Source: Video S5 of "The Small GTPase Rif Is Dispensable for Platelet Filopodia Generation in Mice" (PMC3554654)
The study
The authors made a constitutive RhoF knockout mouse and compared its platelets with those of wild-type littermates in tests of adhesion, shape, actin, aggregation and secretion.

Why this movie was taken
It is the wild-type control for the von Willebrand factor (VWF) surface; a matching movie shows RhoF knockout platelets. Washed platelets were added to a well of a VWF-coated plastic chamber slide, with botrocetin (a snake venom protein) present, at 37°C without flow, to a final 3×10^7 cells/ml. Single panel, live differential interference contrast (DIC), greyscale; no fluorescent marker, so grey levels show optical relief, not a protein. Images were stated to be collected at 1 frame/s for 20 minutes. The file has 600 frames. No clock or scale bar is visible in the frames supplied; the scale is not stated.

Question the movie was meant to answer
How do wild-type platelets behave on this surface over time, and does their number, position or outline change?

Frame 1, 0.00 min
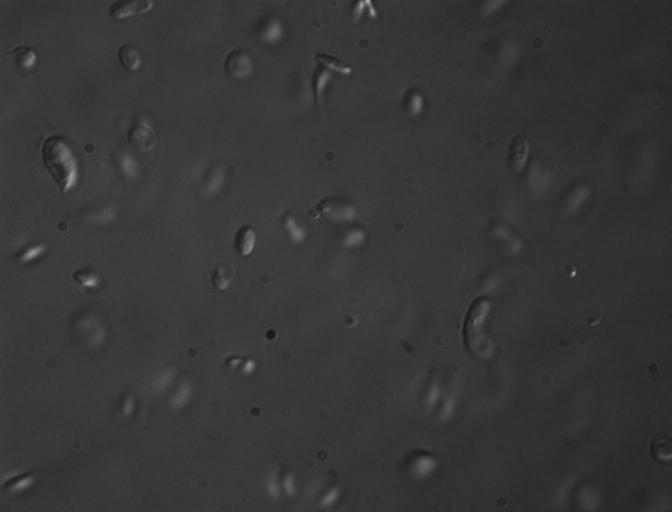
Washed mouse platelets are settling onto a VWF-coated floor, and most have probably not yet bound it. Platelets are anucleate discs that patrol blood and plug vessel damage. In arteries, shear exposes the A1 domain of VWF to the platelet receptor GPIb-IX-V. Here there is no flow, so botrocetin bridges A1 and GPIb instead. In other work, GPIb signalling through Src-family kinases rebuilds platelet actin, mainly into filopodia, with only limited lamellipodia unless integrin αIIbβ3 is strongly engaged. RhoF is linked to filopodia in other cells, so this wild-type movie sets the normal baseline for capture, protrusion and spreading.

At this moment the cells lie at many depths: a few have crisp outlines near the focal plane, while many are blurred, as expected of platelets still in suspension. Smooth ovals beside narrow rods fit resting discs seen at different tilts. No cell shows a broad, flat lamella. A thin process on one cell near the upper left edge, and a tapered tail on one of a touching pair, may be early filopodia or activation during washing. The few much larger, elongated bodies could be large platelets, joined platelets or contaminating cells. One frame cannot show which cells are attached.

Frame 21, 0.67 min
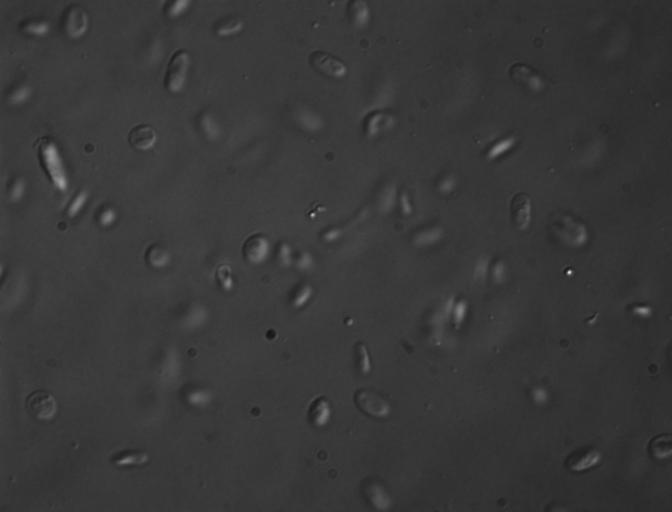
The wild-type platelets are beginning to be captured, one by one, while most are still carried past in the fluid. A platelet near the left-hand giant cell, a small one near the centre-left and one at the right edge held their places throughout. Others arrived and stopped partway through, including one in the upper middle and one toward the right; a bright particle on the floor moved by only a small fraction of a platelet's width, so these holds are real. Botrocetin-assisted GPIb–VWF bonds probably account for them, although settled, unbound cells could also linger.

Some holds look loose: a centre-left platelet rocks and creeps, and the large left-hand cell narrows as it tilts about its nearly fixed upper end, suggesting few contacts. The large curved cell slid out of view, so it was not firmly attached, and the touching pair came apart. The upper-left platelet with the thin process lingers near its place, then drifts against the giant cell's upper end at about 0.23–0.40 min and moves on, its process still trailing on arrival; a process alone was not enough to hold it there. The other held platelets keep smooth, compact outlines with no clear filopodia or lamellae, so capture precedes visible actin remodelling here.

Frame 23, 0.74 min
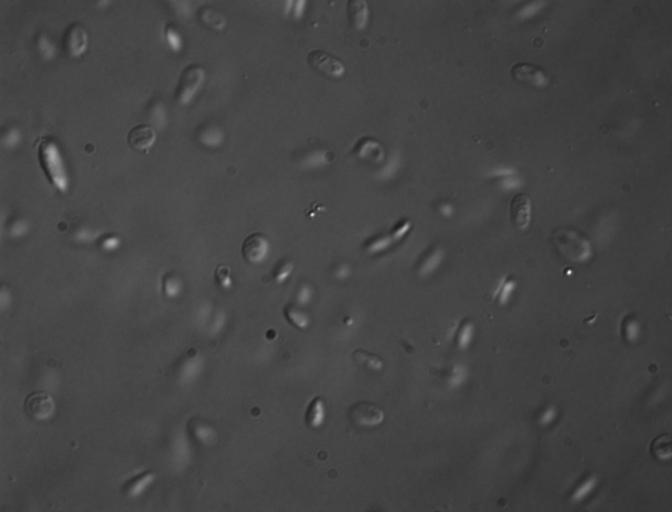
Capture is still selective: a subset of platelets holds its place while neighbours in suspension are carried past in a shared drift. The round cell beside the large left-hand platelet, the pair of ovals in the upper field and the cell at the right edge barely move, consistent with botrocetin-assisted GPIb–VWF bonds, though contact with the floor alone is not excluded.

One platelet just below the centre turns from a narrow rod into a faint, broad oval at almost the same spot. That is probably a disc tipping from edge-on to face-on about a small contact, because spreading should not be so abrupt. Tipping would bring more GPIb within reach of VWF. The large oval on the right still creeps, so its hold looks weak.

Two drifting platelets near the centre line up end to end, which could be adhesion or chance overlap. A blurred cell beside them carried a faint tail that moved with it, arguing against an anchored tether. Held cells show no clear filopodia or lamellae.

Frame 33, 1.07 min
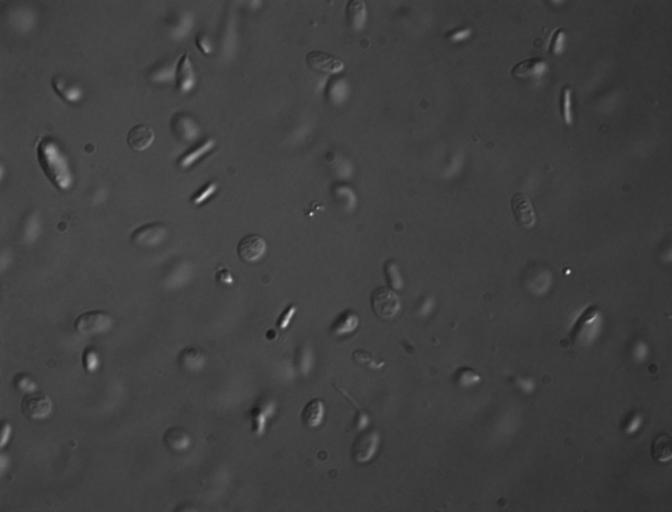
Capture continues, and weak holds are being sorted from firmer ones. The round platelets beside the large left-hand cell and near the centre, and the oval in the upper middle, stay put, consistent with GPIb–VWF bonds. The large oval on the right instead slides steadily with the drift, so it was not firmly held.

The two platelets that had lined up end to end near the centre travel together, slow almost to a stop and remain in contact as one turns face-on. This favours real adhesion over chance overlap, perhaps with one surface-bound cell holding the other. Another platelet stops nearby but stays edge-on, as if held by its rim.

Below them, a small drifting cell trails a long, fine process. It could be a membrane tether pulled from a transient attachment or a pre-existing tail; an actin-driven filopodium is less certain, since the cell is moving. Held cells look granular but still compact, without clear filopodia or lamellae.

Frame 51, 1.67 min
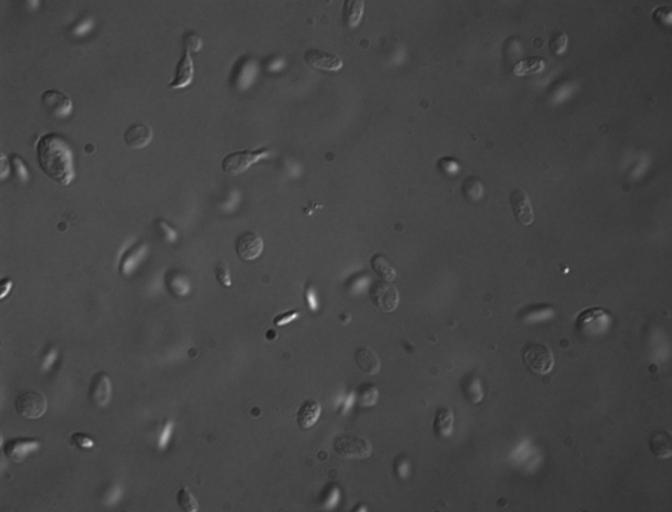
Loosely captured platelets are settling into closer contact with VWF. The earlier holds persist, including the central pair. The large oval on the right, which had slid with the drift, stops by about 1.2 min and then stays tilted at one spot, so a rolling or sliding cell can still be captured, probably once enough GPIb–VWF bonds form. The large left-hand platelet broadens about its fixed upper end, and a small, twisted platelet below the pair becomes a faint, smooth oval without leaving its place. Tipping flat explains this most simply, although early spreading could contribute; either should let more GPIb reach VWF. The oval farther below also stops and stays, while a platelet near the dark speck still rocks edge-on.

A platelet in the upper left-centre arrives already stretched, slows and stops as its tail swings round, so the tail formed before firm capture. The nearby tapered platelet now touches a small neighbour at its tip, perhaps by adhesion. The small platelet with the long process turns end for end and drifts away with its process intact, which weakens the surface-tether idea and favours a pre-existing tail. I see no convincing new filopodia or lamellae on held cells.

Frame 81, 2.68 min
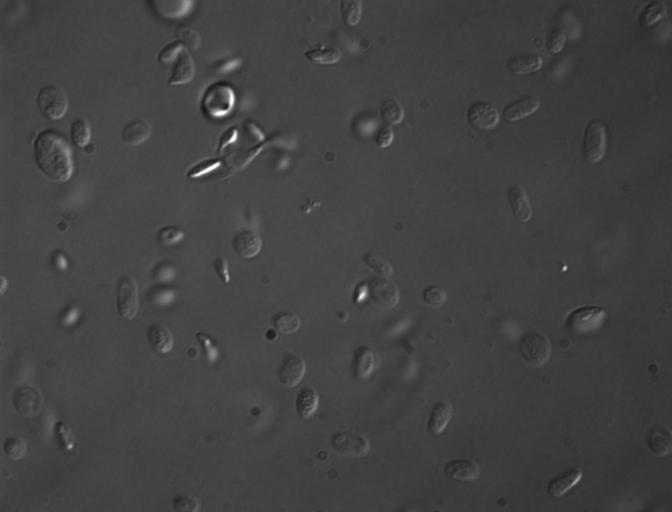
Platelet capture is speeding up, and bound platelets now hold others. More ovals come to rest and stay, including one beside the large left-hand cell, several in the lower half and two side by side in the upper right, so attachment is outpacing release; about 13 cells held still at 0.67 min and about 40 do now.

The stretched platelet's body stays anchored while its neck swings in the fluid, ending in a blurred bulb above the floor. The "tail" is therefore better read as part of a dumbbell, perhaps a barbell-shaped proplatelet form, or two cells joined by membrane. An oval meets its body, turns edge-on and stays; later two small cells lodge beside it. VWF–botrocetin bridging between GPIb receptors could link them; activated αIIbβ3 might add to it, but this movie cannot separate the two.

A small platelet right of the dumbbell arrives already trailing a long, fine tail, stops by about 2.0 min and holds while the tail swings, until an oval lodges against it. Its tail was there before capture, so it is not evidence of a VWF response.

The bright, ring-like cell creeping past is probably a contaminating red cell. Most held platelets remain compact, without convincing new filopodia or lamellae, so recruitment still leads visible actin remodelling.

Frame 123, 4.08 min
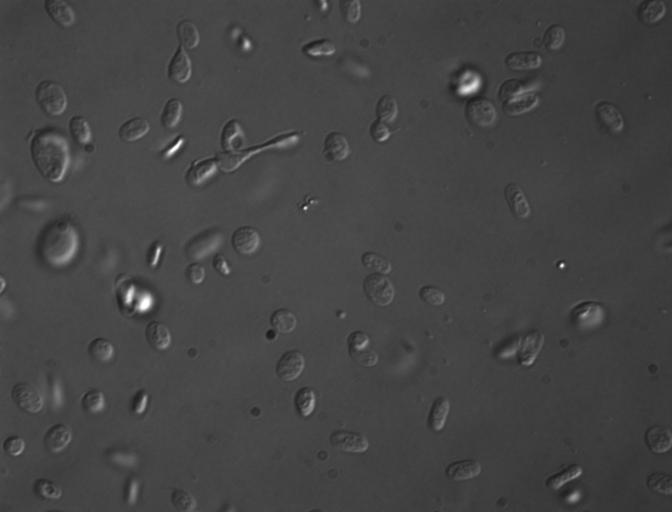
Capture continues to outpace release, and the bound platelets increasingly act as landing sites. New ovals settle and stay in the upper left, upper middle and lower left. A platelet lodges against the right-hand pair and another against an oval just below the centre, probably through shared VWF–botrocetin bridges, though settling against a neighbour could look similar.

The stretched platelet's swinging neck slows, straightens and comes into focus by about 3.6 min, so its free end has probably found the floor too. That end now looks only slightly widened, so the earlier dumbbell reading is less secure. Its left-hand partner tips from a bright rod toward an oval. Tipping also reverses: a face-on platelet at lower right turns narrow again as another touches it, so broadening need not mean spreading.

The probable red cell rolls slowly past, and a large out-of-focus cell drifts by unheld. The fine spike that shows briefly near 4.0 min belongs to the small platelet that was captured with a tail, so it may be that old tail rather than a first filopodium; the other held cells remain compact.

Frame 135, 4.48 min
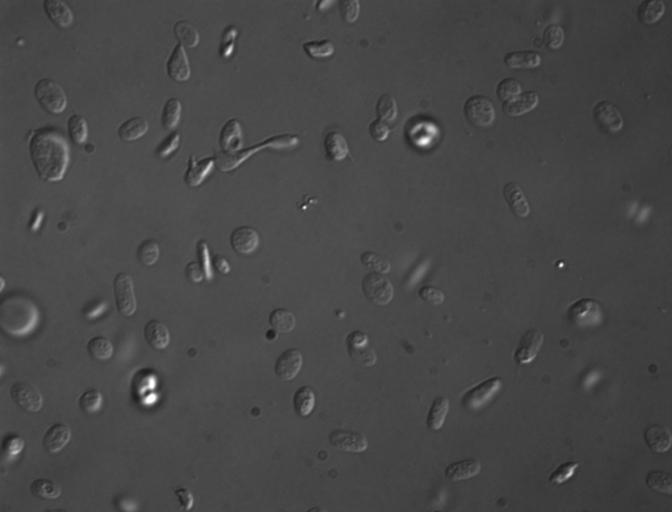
Capture is becoming more secure for many platelets, although newcomers still sort into held and lost. The two bright probable red cells roll through the field, and the left-hand one passes directly over or against several bound platelets without dislodging them. That is a mild test, but it fits several GPIb–VWF bonds per cell.

Two edge-on platelets in the left half tip toward face-on without leaving their places. A blurred platelet slips off its lower-right neighbour, comes into focus as a rod, slows nearby and then tips into an oval, so contact with a held cell can precede floor capture. Another rod lodges between two small platelets, while an edge-on one at lower left lifts away.

Actin remodelling may be starting. The stretched platelet's left-hand partner has a short knob and then spikes on its upper side from about 4.1–4.2 min, changing from frame to frame but still present now, so a tilted rim is an unlikely explanation and early filopodia are probable. The round platelet beyond the dumbbell's far end has a hair-fine line, seen only at the end of the interval. The spike on the tail-bearing platelet is no longer clear. No lamellae are visible.

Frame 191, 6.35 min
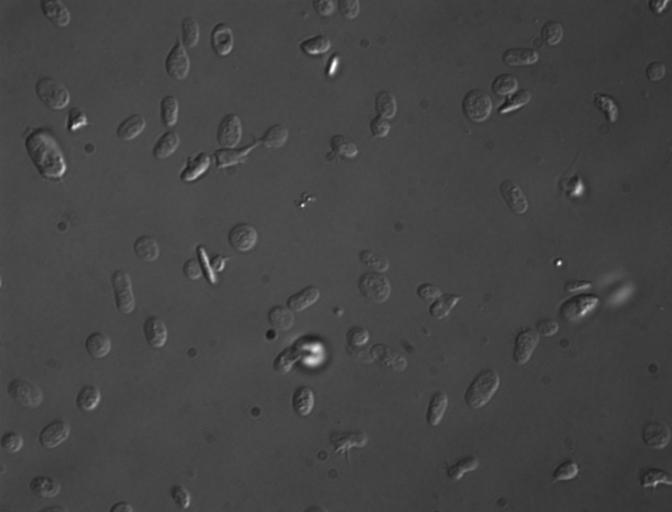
Bound platelets are now switching from passive capture to cytoskeletal remodelling, one cell at a time. By about 4.75–5.0 min the small platelet beside the giant cell has fine processes and the stretched platelet's far end carries short spikes; the giant cell's lower end grows spikes by about 5.55 min. The clearest case is the elongated oval low in the centre: it keeps its place and stays smooth to about 5.8 min, buds from one side, and within about 5 seconds by the labels bears a fan of fine processes, which keep changing to 6.35 min. These are convincing filopodia, probably parallel actin bundles driven by GPIb signalling. A platelet at the lower right edge grows similar spikes. Others in the upper right, centre and lower right become narrow or crumpled, as does the small one beside the giant cell, fitting disc-to-irregular shape change by actomyosin contraction, though tilt may contribute. The central one deforms before the probable red cell reaches it.

The response is staggered, since many neighbours remain smooth; contact number or activation threshold could differ. No broad lamellae appear.

The stretched platelet's far end rounds into a disc on a thinning neck, restoring the dumbbell reading, while its body turns ragged. Capture adds more ovals beside bound cells near the dark speck and right of centre, but most of the rise in bound cells is over by about 5.3 min.

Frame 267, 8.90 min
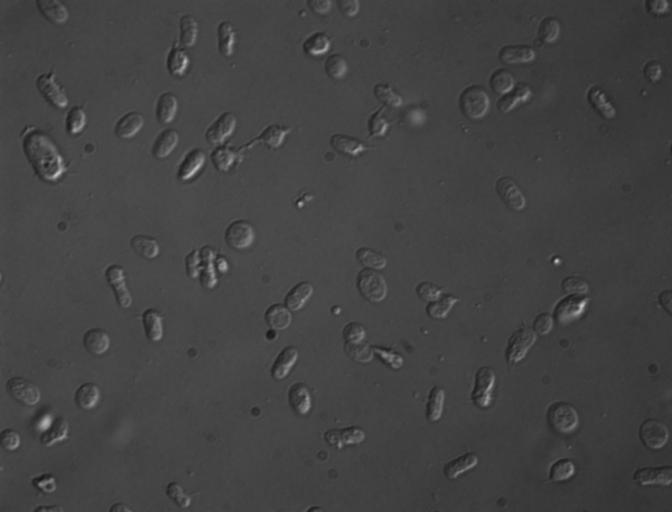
Cytoskeletal remodelling is spreading through the bound platelets, which mostly narrow, pinch or roughen rather than flatten. Left of centre, a smooth elongated platelet gains a persistent waist by 7.63 min, a nearby round one becomes bean-shaped by 8.46 min, and the oval below narrows and puts out fine processes. The large oval at upper left turns ragged and spiky in place. Actomyosin contraction probably buckles the disc and its microtubule rim; tilting alone would not readily explain the waists and spikes.

Filopodia are dynamic here: the low-central platelet's long spikes largely shorten by 7.19 min, leaving a knobbly rod. Shape change also reverses: the central platelet stays bent for roughly 0.7 min after the probable red cell has rolled clear, then is smooth by about 7.6 min. It had also bent before contact, so a reversible contraction explains it better than a push from the passing cell.

The dumbbell keeps its thin neck while both ends grow ragged. A new round platelet settles at lower right by 7.19 min, but several round neighbours remain smooth and no broad lamellae appear, consistent with limited spreading on VWF.

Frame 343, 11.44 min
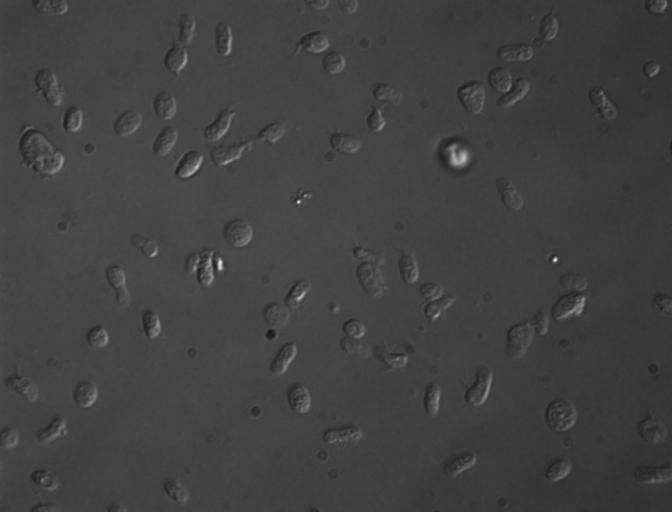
Remodelling is now the main activity among bound platelets, while capture adds few cells. Filopodia are exploratory rather than permanent: the dumbbell's far end is spiky at 8.90 min, smooth by 9.73, spiky again at 10.17 and smoother afterward, probably cycles of actin polymerisation and retraction. Its neck persists throughout.

A newcomer hovers, out of focus, beside the central pair from about 9.5 min, drops into focus by about 10.2 min and shows fine processes within seconds. For a time a thread-like process lies between it and its larger neighbour, which had already changed from a smooth oval to a spiky-edged, tapered cell as the newcomer arrived. The delay from first contact to filopodia is therefore under a minute here, shorter than for many early arrivals, and the thread may be a filopodium or tether linking the two.

More discs deform in place. The large round platelet at upper right loses its curve by 9.73 min, before the drifting round cell approaches, and an oval left of centre develops a waist, fitting actomyosin contraction. The giant left-hand cell indents near its lower end. At lower right, a spiky platelet becomes broader and blunter, perhaps by limited spreading, though tipping could contribute. Several discs remain round, and no convincing broad lamella appears.

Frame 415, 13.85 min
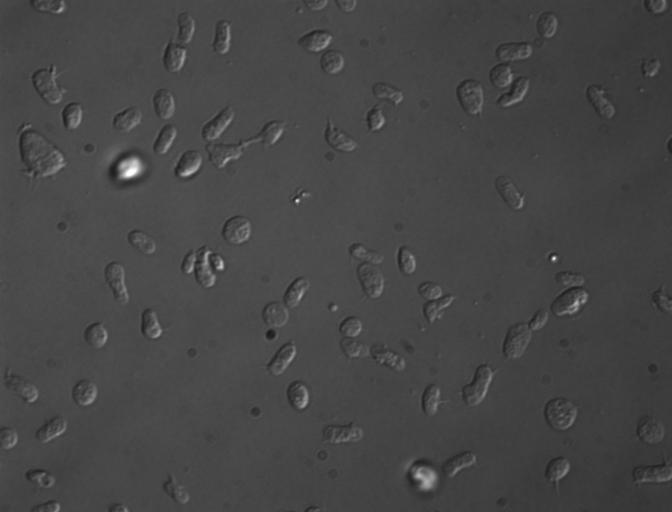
The attached platelets keep remodelling while recruitment nearly stops: I see no new platelet clearly captured. Filopodia turn over individually. The upper-left oval is fairly smooth through 13.44 min, then spiky at one end by 13.85. A central oval in the upper half ends tapered with a long process, and the round lower-right platelet gains a fine one. Meanwhile, the spikes on two platelets near the top and on the recent arrival beside the central pair are gone. This fits repeated actin polymerisation and retraction.

Body shape is reversible too: a small, waisted platelet left of centre becomes a smooth oval, so a waist need not mark lasting contraction. The giant left-hand cell's indentation fills out and its lower end broadens with short spikes, perhaps limited local spreading; the dumbbell's ragged body also widens, but its neck persists.

Two probable red cells roll across several platelets without dislodging them, supporting firm adhesion. One neighbour was already irregular by 12.24 min, before contact. Broad lamellae remain absent.

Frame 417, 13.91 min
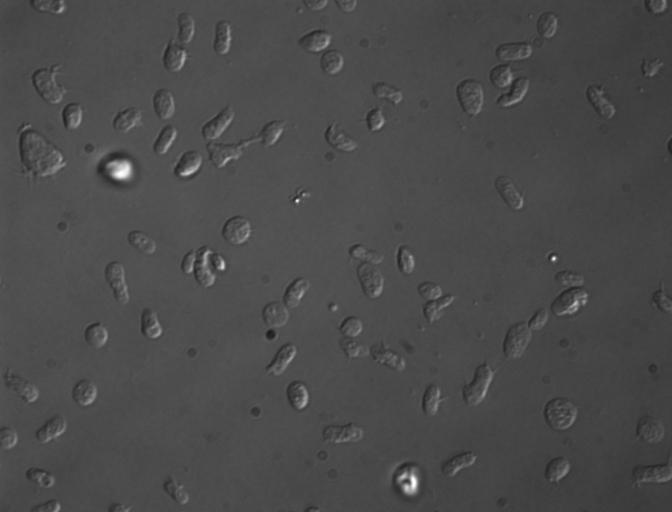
The bound platelets hold firm while their filopodia turn over within seconds, by the labels (the real time per frame is uncertain). In the upper half, the central oval loses the long process seen at 13.85 min and its tapered end becomes blunter, while the round lower-right platelet's single fine process gives way to a short, fuzzy fringe. Retraction after actin disassembly or inward pulling is likely, though a thin process could also swing out of focus. Elsewhere a platelet at the right edge now points a process upward, and a small oval in the upper left roughens at one side, so protrusion probably continues as neighbours withdraw.

Cell bodies scarcely move and none is visibly captured or lost, which suggests that adhesion does not depend on any single filopodium. Only the two probable red cells travel, rolling and turning with the drift. The giant cell and the dumbbell, with its neck, are essentially unchanged, and no lamella forms.

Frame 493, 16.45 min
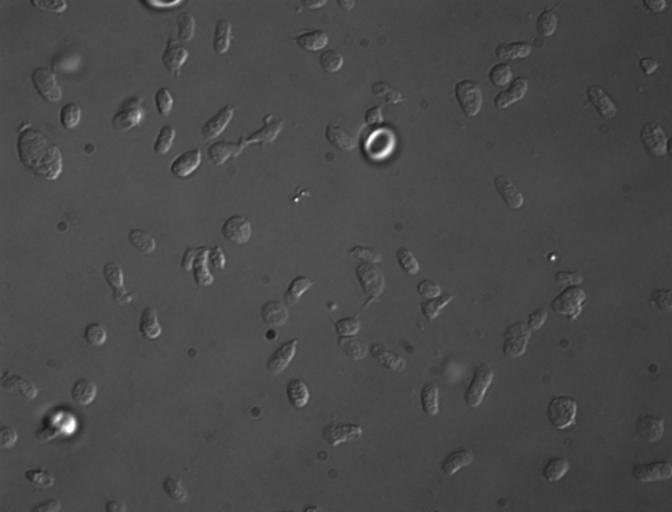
The bound platelets keep reshaping in place, with protrusion and retraction running side by side. The large round platelet at lower right briefly holds out fine threads near 14.4 min and is otherwise smooth, then from about 14.8 min flattens along one edge and grows short spikes there, staying angular afterward. This fits filopodia combined with actomyosin contraction, probably a late response to sustained GPIb signalling. Left of centre, the waisted platelet pinches further and its lower end becomes ragged by 16.02 min, after a probable red cell has rolled over it, so contact might have contributed. Meanwhile the giant left-hand cell and the upper-left oval lose their spikes.

The dumbbell's far end alternates between tapered and rounder, ending ragged with a shorter, thicker neck; the neck is therefore less fixed than I suggested. Fine processes also appear on central and upper-right platelets.

The probable red cell passes several platelets without displacing them. A newcomer tumbles in at the right edge, tips from a rod to an oval by about 16.0 min and then keeps its place, so it is probably captured and recruitment is slow but not over. No broad lamella forms.

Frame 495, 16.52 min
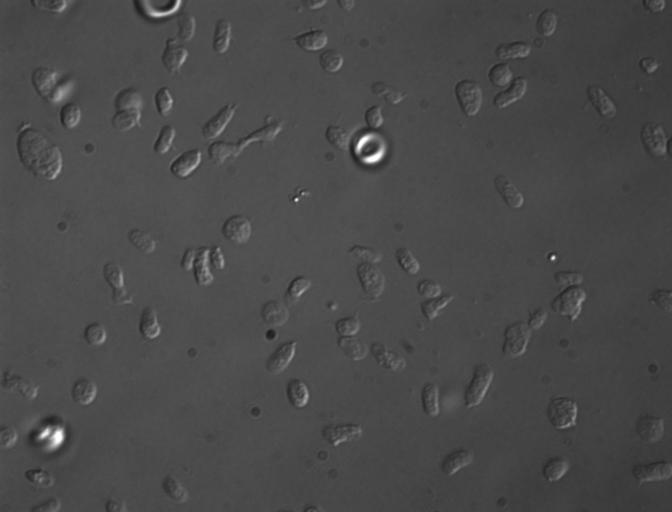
Bound platelets stay anchored while loosely held or free cells move among them, and a few filopodia shorten. Fine processes on the larger central platelet and on the oval above the dark speck are shorter within these few seconds. Actin-bundle disassembly and retrograde pulling probably shorten them, although thin processes could also bend out of focus. The waisted platelet's lower end stays ragged, so protrusion has not stopped everywhere.

Two cells in the upper left are still not captured. Over the small, spiky oval there, a bright, edge-on neighbour becomes a faint, rounded disc, which fits tipping face-on about a contact rather than sudden spreading. Farther left, a blurred platelet slides down the side of the ragged platelet, briefly turning rod-like, and keeps moving, so it is passing rather than held. Another drifts between two lower platelets. The probable red cells shift without dislodging any neighbour, and no lamella forms.

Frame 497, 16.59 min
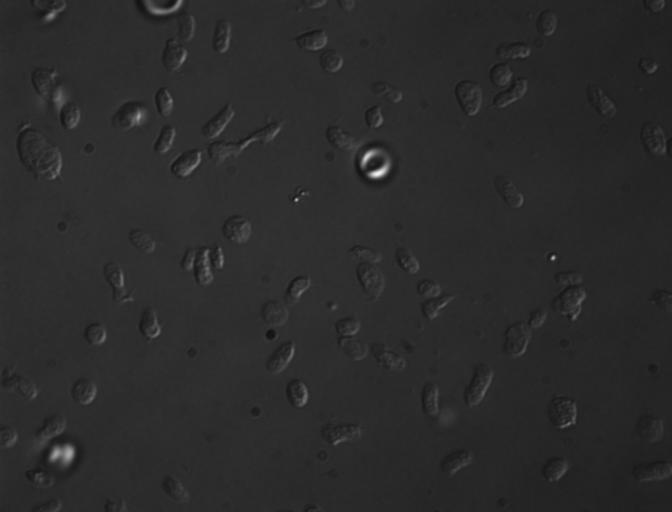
The bound platelets keep their grip while loosely held or unattached cells move around them. The lower-left probable red cell rolls on and uncovers a platelet that then stays put as the roller leaves, and the central one moves away from its neighbour without dragging it. Both fit firm, probably multi-bond GPIb–VWF adhesion, although the uncovered platelet's earlier position was hidden.

In the upper left, the faint disc over the small, spiky oval turns back into a compact, bright, out-of-focus body without leaving that oval. Its broadening was therefore reversible tipping rather than spreading, probably about a contact with its neighbour. The other blurred platelet slips from the ragged cell into the gap beside the next small oval and is still moving, so its contact was brief. Another drifts past the lower platelets.

The pointed platelet right of centre keeps a process that tapers finely, so not all filopodia are withdrawing; the dimmer image makes other fine losses uncertain. The dumbbell is unchanged and no broad lamella forms.

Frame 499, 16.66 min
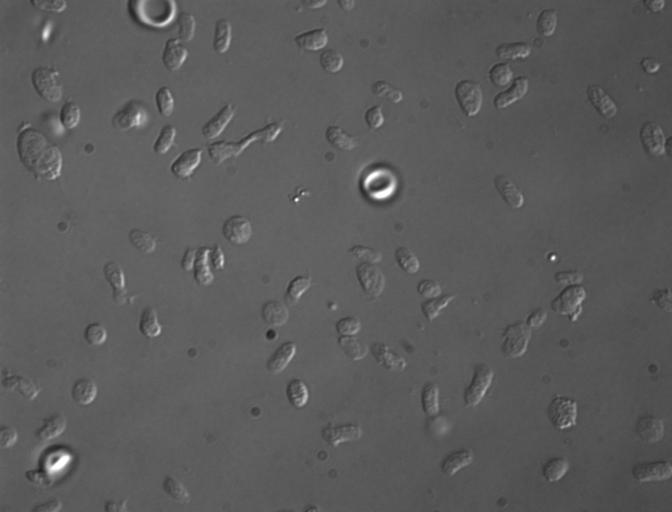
The bound platelets keep their anchorage and shape, while cells with weak or no hold move past them. In the upper left, the blurred platelet that slid down the ragged cell passes the next small oval and now lies between that oval and the giant cell. It touched each neighbour for only seconds, so those contacts rested on few bonds, if they were adhesive at all. The other blurred cell stays over the small, spiky oval nearby, its capture unresolved. A further bright, edge-on cell drifts in past the platelet at the top edge, and a blurred cell drifts past the rod low in the field without being captured.

The probable red cells roll on, and the platelet just left of the central one stays put as it moves away, again consistent with firm GPIb–VWF adhesion. The pointed platelet right of centre keeps its fine process and the dumbbell its neck, so some protrusions outlast these short intervals. I see no new lamella or convincing spreading; the brighter illumination merely makes edges clearer.

